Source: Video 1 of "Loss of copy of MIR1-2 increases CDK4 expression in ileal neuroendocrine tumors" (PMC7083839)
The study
Ileal neuroendocrine tumors often lose one copy of chromosome 18, which carries MIR1-2, the gene for the microRNA MIR1-3p. The authors put MIR1-3p or a control microRNA into human neuroendocrine tumor cell lines and test effects on cell cycle genes and on growth. They also study patient tumors.

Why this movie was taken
It is the control microRNA condition for BON1, a human pancreatic neuroendocrine tumor line, to be compared with a MIR1-3p movie. Cells were transfected 16 h before imaging, then photographed in an Incucyte ZOOM live cell microscope every 2 h. Single panel, one representative field, greyscale, with no fluorescent marker described. Printed clock: day 0, 0:00 to day 4, 22:00. Scale bar 300 µm; field 1.70 x 1.27 mm. Cell line and treatment are inferred from file order; the frames do not name them.

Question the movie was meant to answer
How does the area of the plate covered by cells change over about five days under the control treatment?

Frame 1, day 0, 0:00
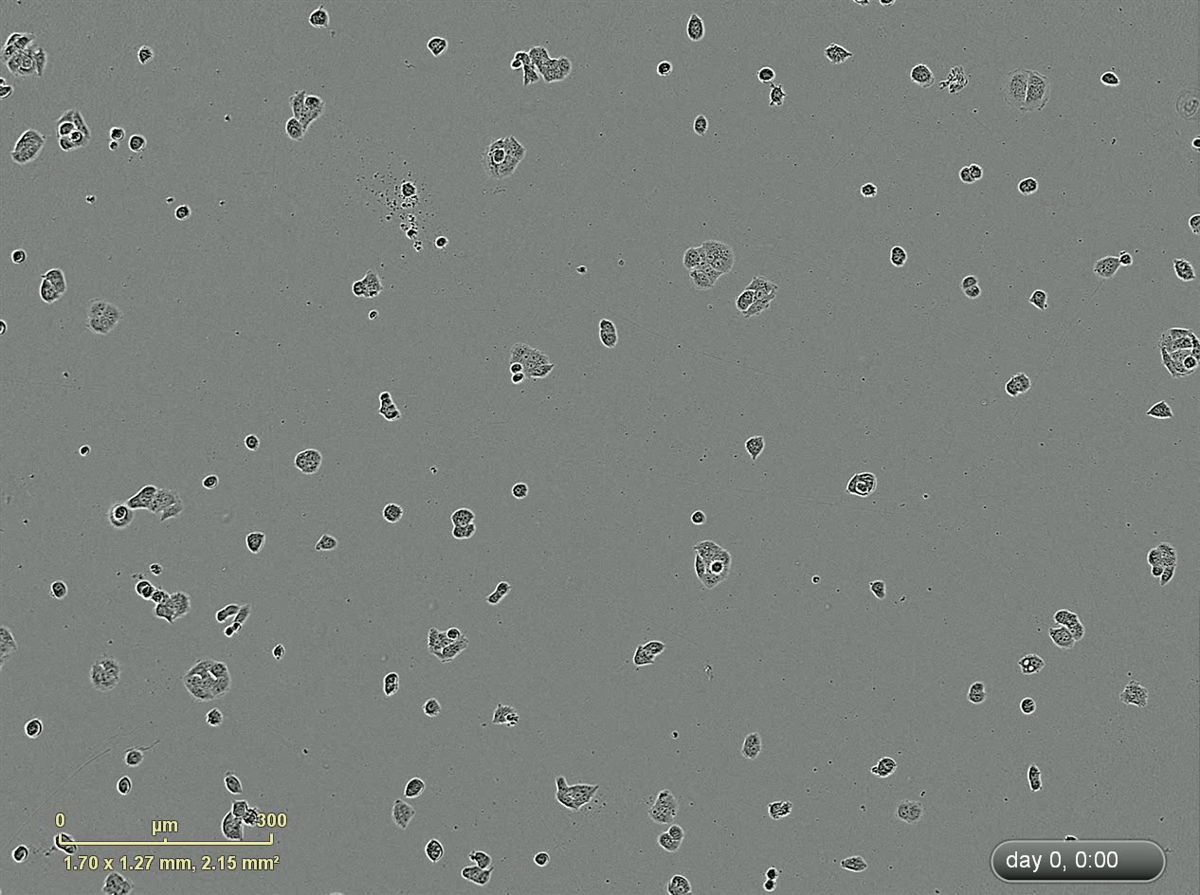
The system is a sparse culture of human neuroendocrine tumor cells, taken to be BON1, which attach to plastic, spread, and divide into cohesive epithelial-like islands. Sixteen hours earlier they probably received a control microRNA. Like any microRNA mimic, it should load into Argonaute, but it should not repress the cell cycle messages that MIR1-3p is being tested against. This movie therefore gives the baseline growth, including any stress from transfection itself. The area covered reflects division, but also how far each cell spreads, and losses through death or detachment, so it is not a pure readout of proliferation.

At present the cells cover only about 7 percent of the plate, so space is not limiting growth. Many are single and compact, with the strong bright rims that thick, rounded cells produce in unlabelled imaging; they may be weakly spread, preparing to divide, or unhealthy, and one frame cannot separate these. Others have flattened into thin, granular cells joined in islands of two to several, which may be sisters or cells plated as clumps. A few fragmented bodies, one surrounded by scattered particles, suggest that some cells have already died, possibly from handling or transfection.

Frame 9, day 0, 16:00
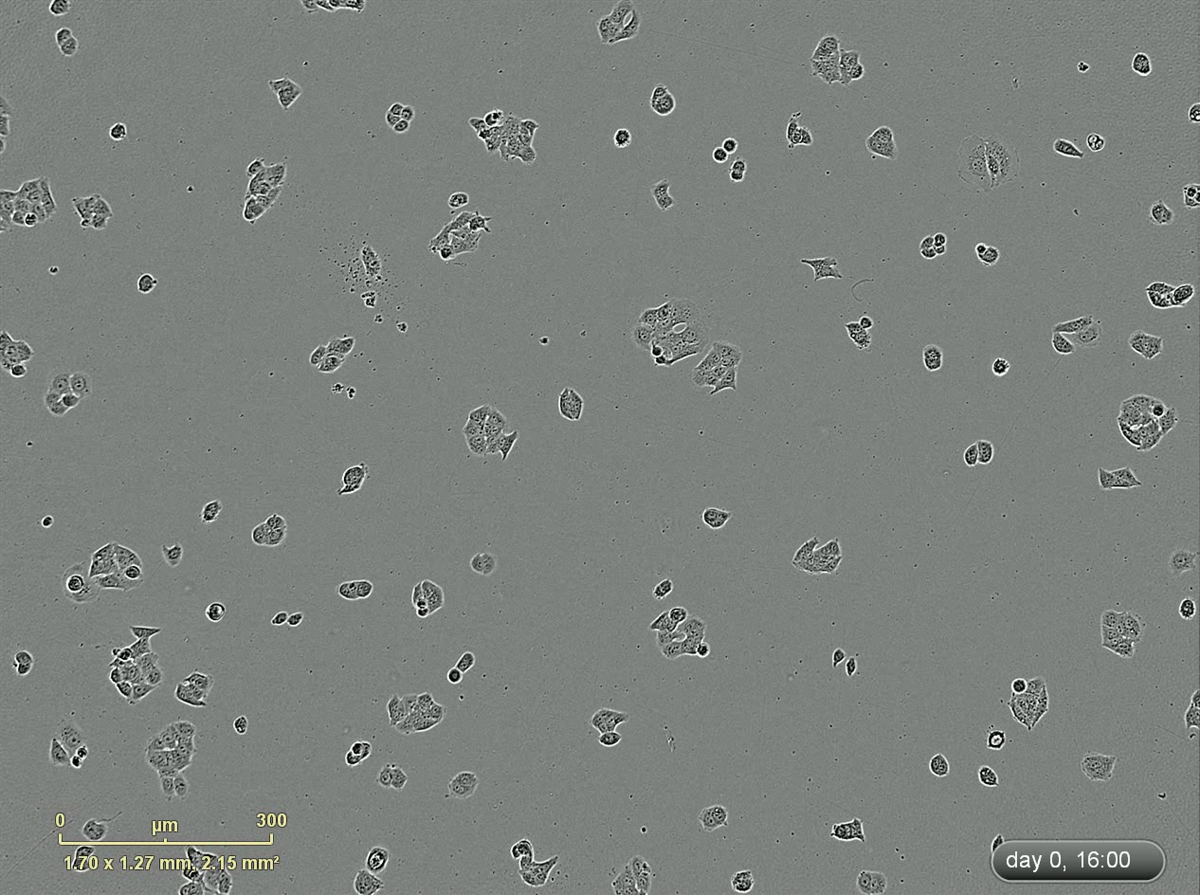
The population has entered active growth: cells are dividing and their daughters mostly stay attached, so singles become pairs and pairs become small islands. One flattened, triangular single cell rounded and was a pair by about 10 h, and one compact pair is now a cluster of about four. This shows that at least some of the bright, rounded cells were dividing, and that transfection has not broadly arrested the culture.

Covered area has risen modestly, from about 7 to about 10 percent. Spreading probably contributes as well as division, since several compact cells have flattened and enlarged islands have sent out pointed edges, presumably actin-driven protrusions. Most islands keep their relative positions; the large common displacement in the first hours is a shift of the imaged field, not migration.

Loss is minor: one fragmented body has gone and another small body has broken up. The cell among scattered particles has elongated, so it may be a survivor beside debris rather than the dying cell itself.

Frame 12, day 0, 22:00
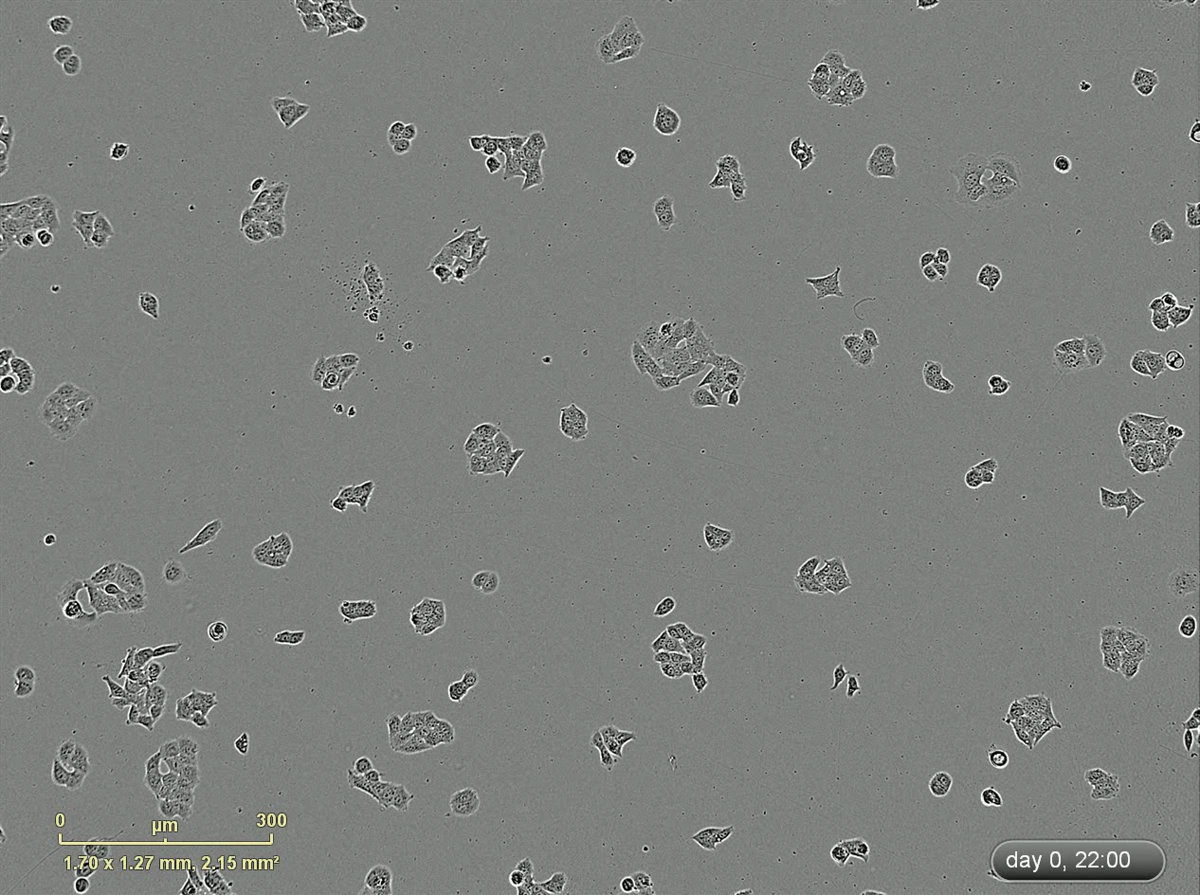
The islands are growing by division within their own ranks and are now also joining their neighbours. In several flat islands, cells rounded up, and within about two to four hours the island was flat again. This fits mitotic cells loosening their substrate adhesions to divide and their daughters respreading, although chromosomes are not resolved. One island opened an internal gap as its cells rounded, then narrowed it as they flattened.

The two large central islands have met and become continuous, and two small groups low in the field have linked. Protruding edges probably touched and formed adhesions, likely through E-cadherin, which BON cells express strongly (PMC7140066). Such mergers change island number and size without in themselves adding covered area. Covered area has edged up to about 11 or 12 percent.

One compact single cell became a spindle within two hours and stayed so, which shows spreading without division. Loss remains low: a bright, mottled cell near the large flat pair has disappeared, probably detached. Open plate still surrounds nearly every island, so crowding is unlikely to restrain growth.

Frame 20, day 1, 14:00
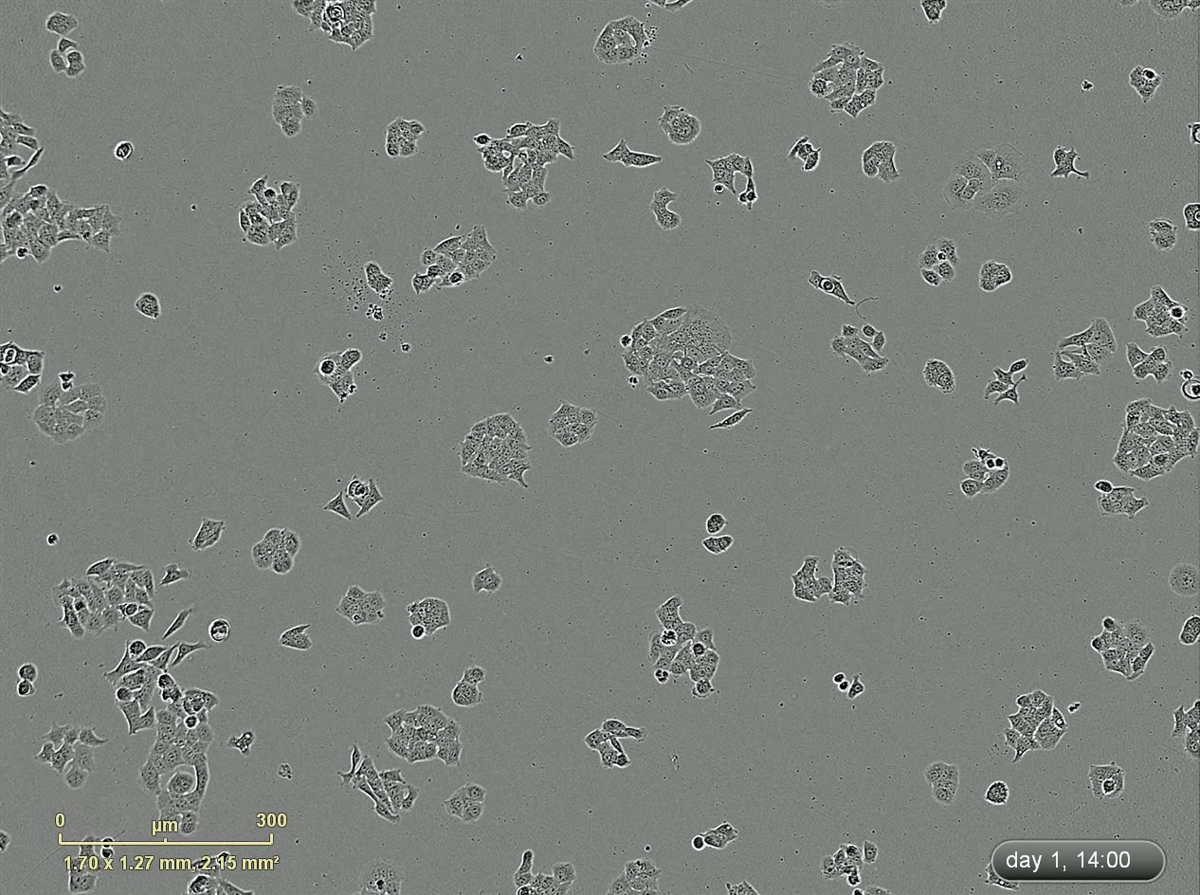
Division is probably now driving most of the gain in covered area, to about 18 percent, and it often comes in bursts within one island. By 4 h on day 1, several cells rounded together in a small group near the left edge and in an island in the lower right. Both flattened again within about two to four hours, and the left-edge group then fused with its larger neighbour. Islands are probably clones of recent sisters, so their cell cycles may still run nearly in step.

In the lower left, a loose, spiky group extended a cell toward the flat island below, and by 14 h both formed one continuous patch with a third group. Contact is not strictly permanent, because the compact island low and right of centre has reopened a cleft since dividing.

One bright single cell beside the lower-left islands has stayed round since about 6 h on day 0, some 32 h and too long for an ordinary mitosis. A pale internal compartment has appeared in it, so it is probably arrested, vacuolated or dying. Abundant bare plate still leaves room for expansion.

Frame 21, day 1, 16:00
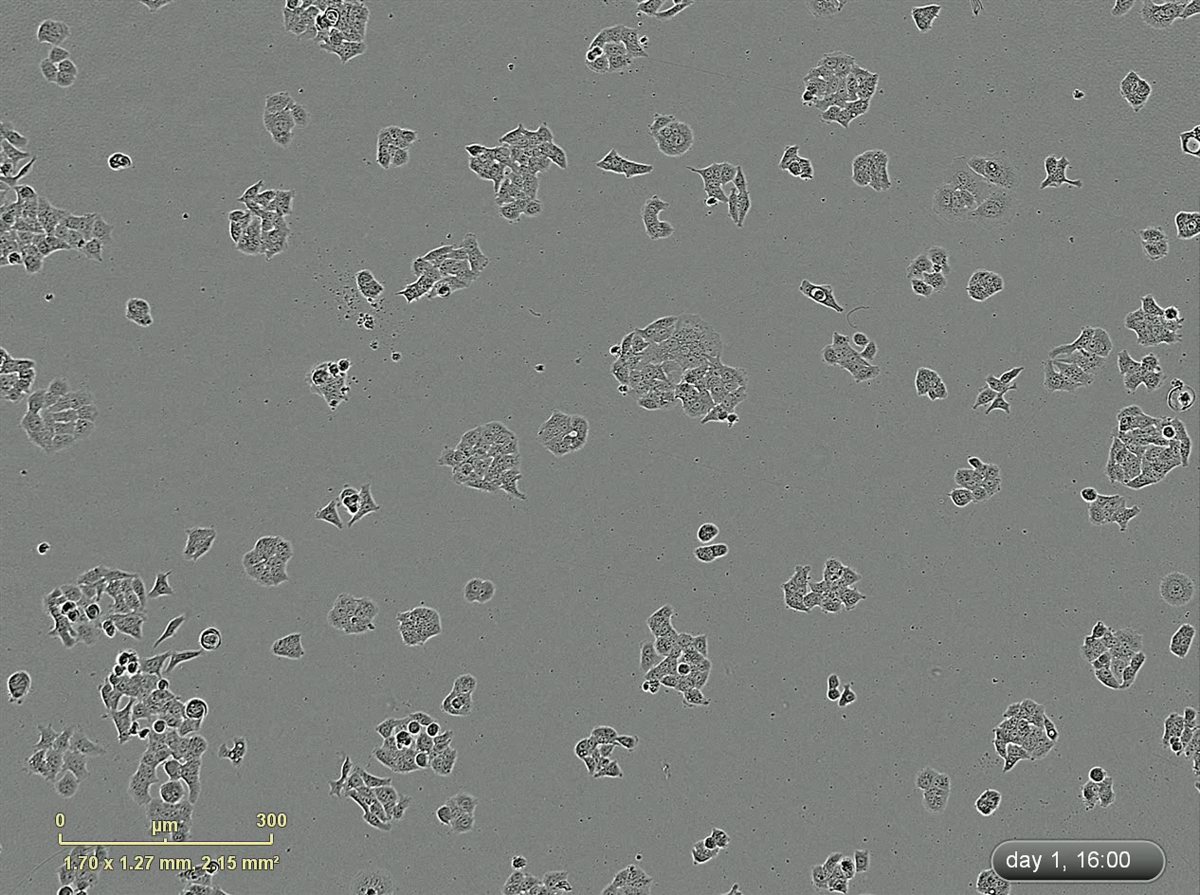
Another division burst is probably under way, this time in the lower-left quarter. The broad island low and left of centre was flat two hours ago; now four or five of its cells are rounded and bright while their neighbours stay spread, so its cells are only partly in step. Several cells have also rounded in the nearby large left island, which holds internal gaps. Loss of substrate adhesion and cortical tension at mitotic entry would explain both, though stress or early death would look similar until the cells respread.

Elsewhere, recovery is visible: a rounded cell on the rim of one compact island is no longer distinct and the island is flat, so it has probably respread. The spindle-shaped single cell beside the central island is no longer separate; bright, rounded bodies at the island's tip now stand in its place, so it may be dividing as it makes contact. Two neighbouring groups right of centre have become continuous.

Covered area has still risen by about one percentage point, to about 19 percent, so local contraction scarcely dents the growth of the whole field. The isolated round cell has persisted to about 34 h, further against ordinary mitosis.

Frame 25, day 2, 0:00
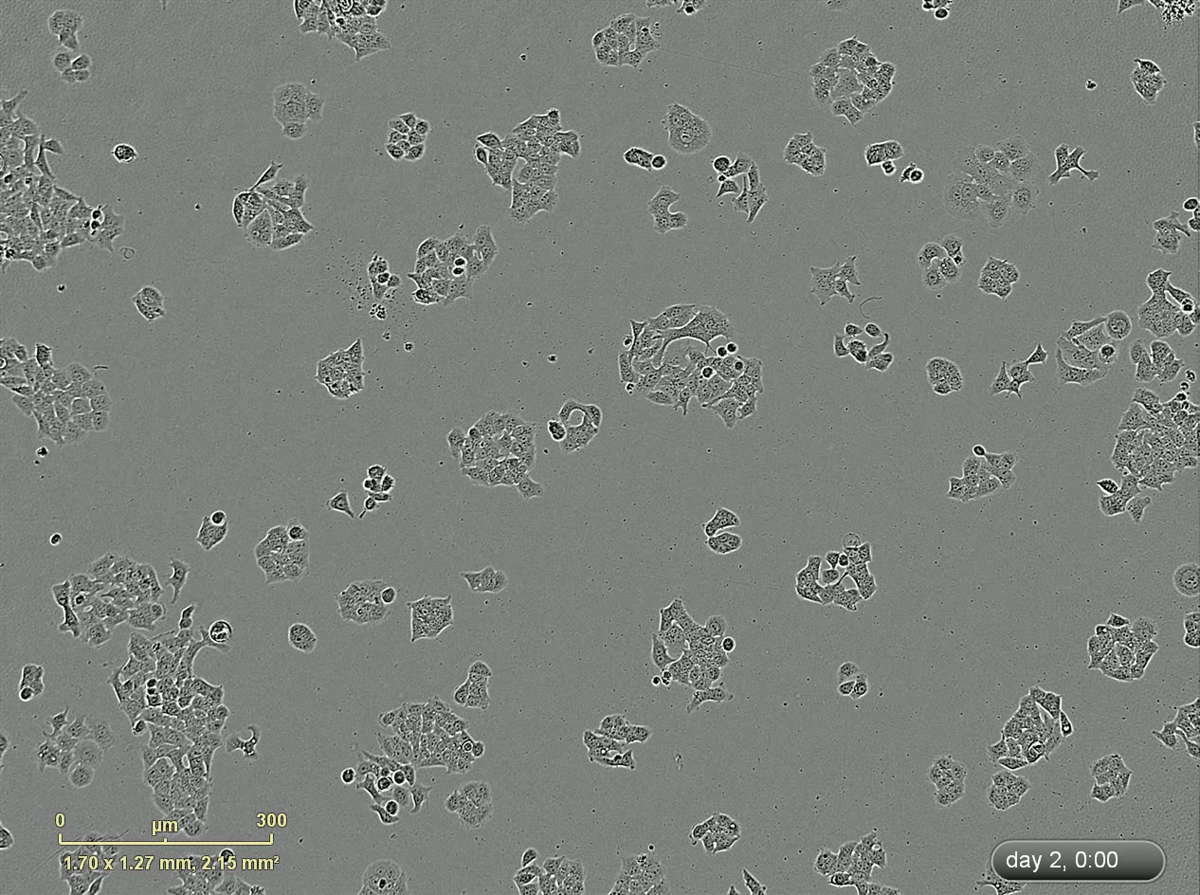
The bright, rounded cells in the broad lower-left island were mostly dividing: by 20 h they had respread, leaving a flat, larger island with more cells. This favours mitosis over stress or early death. The loosely packed patch beside it stayed largely flat until 22 h, but several of its cells are now rounded as the two groups meet, so each group keeps its own timing. The neighbouring column of cells has also flattened and closed most of its internal gaps.

The central island, where a group of cells rounded at 20 h, has opened a broad arched gap, and the small island beside it a round hole. Rounding and contraction of cells that remain joined to neighbours probably tear the sheet from the plastic, so gaps can open without cell loss. In other cells, mitosis weakens adhesion to matrix while integrins strengthen adhesion to adjacent cells (PMC10104879), which would favour this.

Covered area has risen to about 23 percent, with bare plate still plentiful. The persistently round cell, now contacted by a neighbour's extension, has reached about 42 h without dividing. A speckled mass in the upper right corner suggests local death, but it is cut off by the field edge.

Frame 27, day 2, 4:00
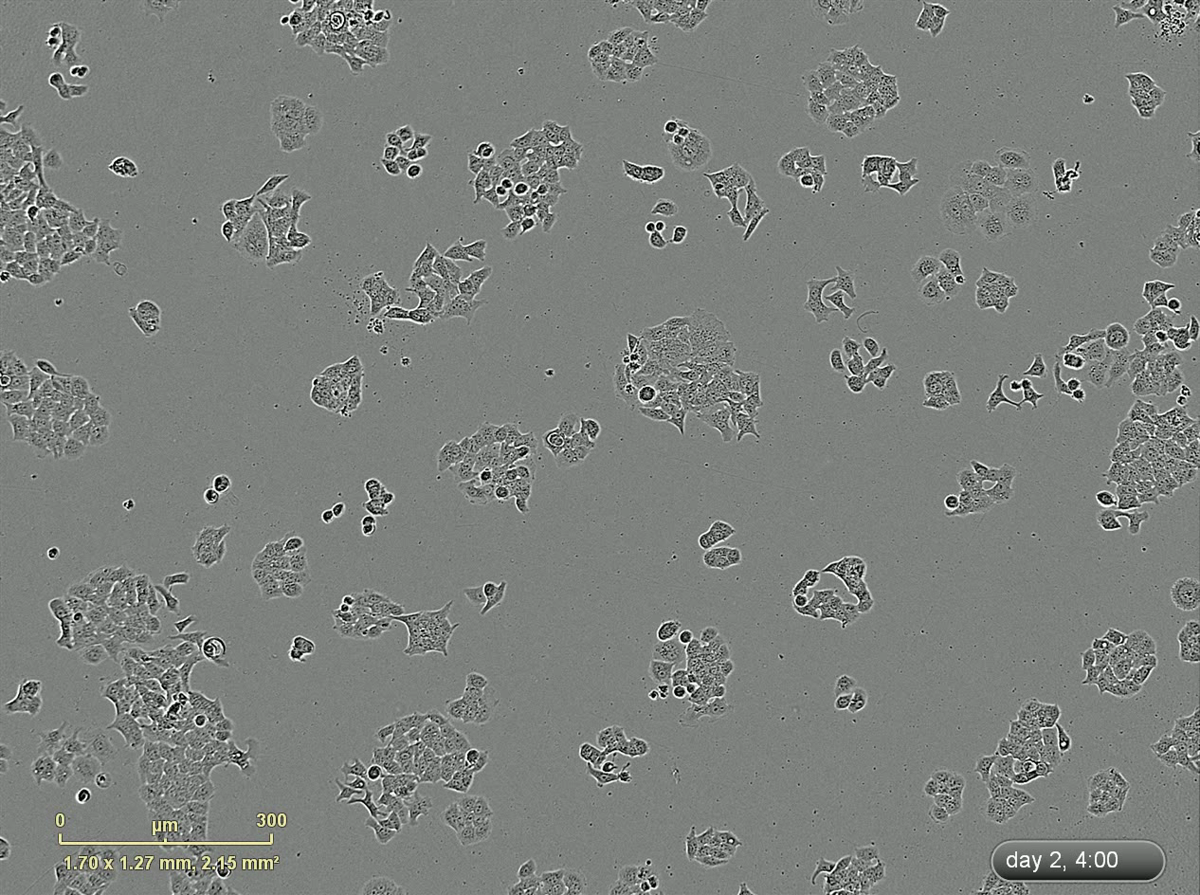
The sheets are repairing gaps about as fast as they open them. The central island closed its broad arch within two hours and is again continuous, with thin, well-spread cells, and the small island beside it has filled its round hole. Four hours is too short for growth alone to fill such spaces, so cells probably respread and crawled inward by actin-driven protrusion. This supports temporary retraction rather than cell loss. The ring-like island right of centre, in contrast, has opened further into a C.

Division timing remains local. The upper central island was mostly flat two hours ago and now has about half a dozen rounded cells, probably entering mitosis, while the loose lower-left patch has largely respread. Two left-of-centre islands first formed a bridge, then joined broadly.

A star-shaped group near the upper right suddenly shrank into a bright, irregular body with small fragments; death, retraction and rounding for division all remain possible. The persistently round cell has reached about 46 h. Covered area is about 25 percent.

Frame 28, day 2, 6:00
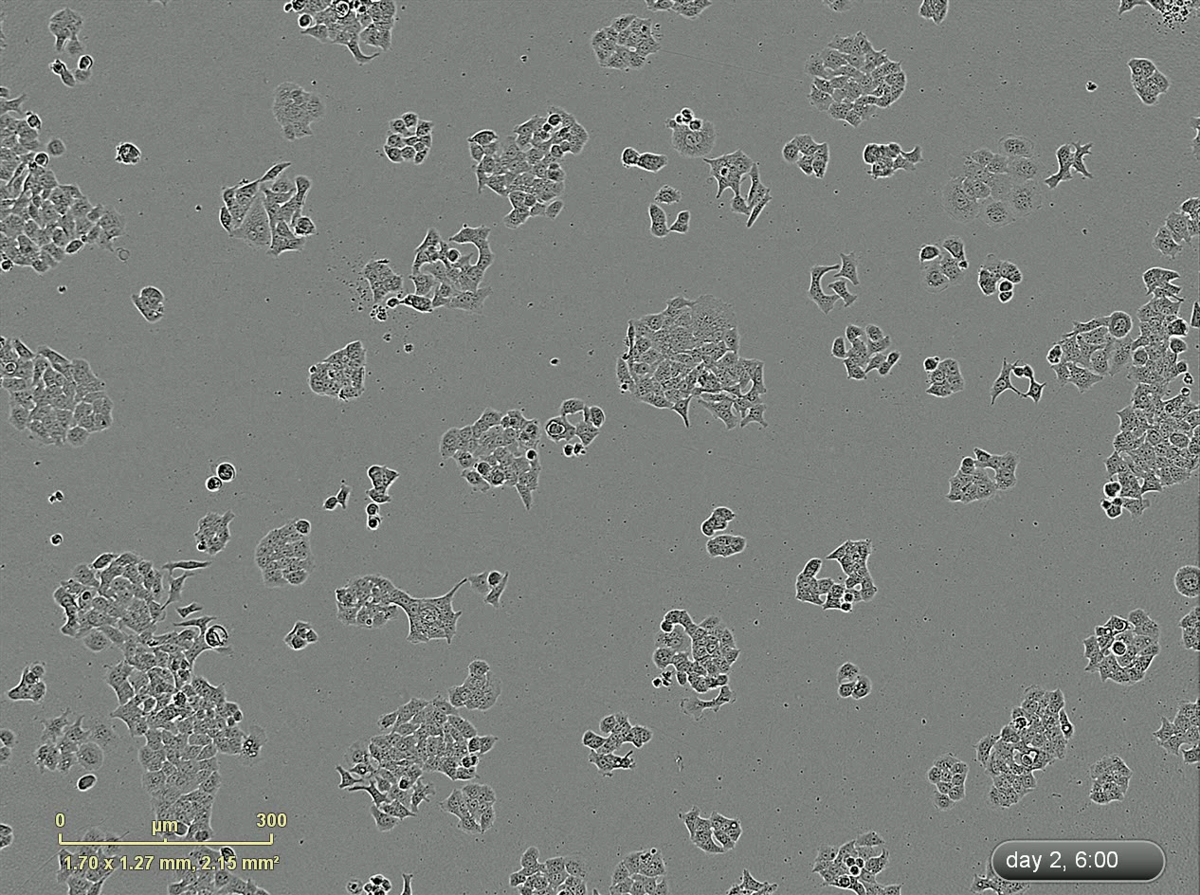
Most of the cells that had rounded are respreading, so this interval completes a local round of division and covered area rises to about 26 percent. The upper central island, studded with rounded cells two hours ago, is again mostly flat and continuous, which fits mitosis and daughters regaining adhesions. The bright round cell in the large central island has also lost its distinct outline.

The shrunken group near the upper right has reopened into spread, star-shaped cells, so it did not die; it had rounded or retracted temporarily, perhaps to divide.

Left of centre, the spiky island has stretched a long, tapered arm up to a nearby small group, probably by actin-driven protrusion before a merger. In the lower centre, one island still carries an internal cleft, reshaped as its lower rounded cells flattened. The persistently round cell, now at about 48 h, shows a curved internal boundary, suggesting a large vacuole or possibly an engulfed cell.

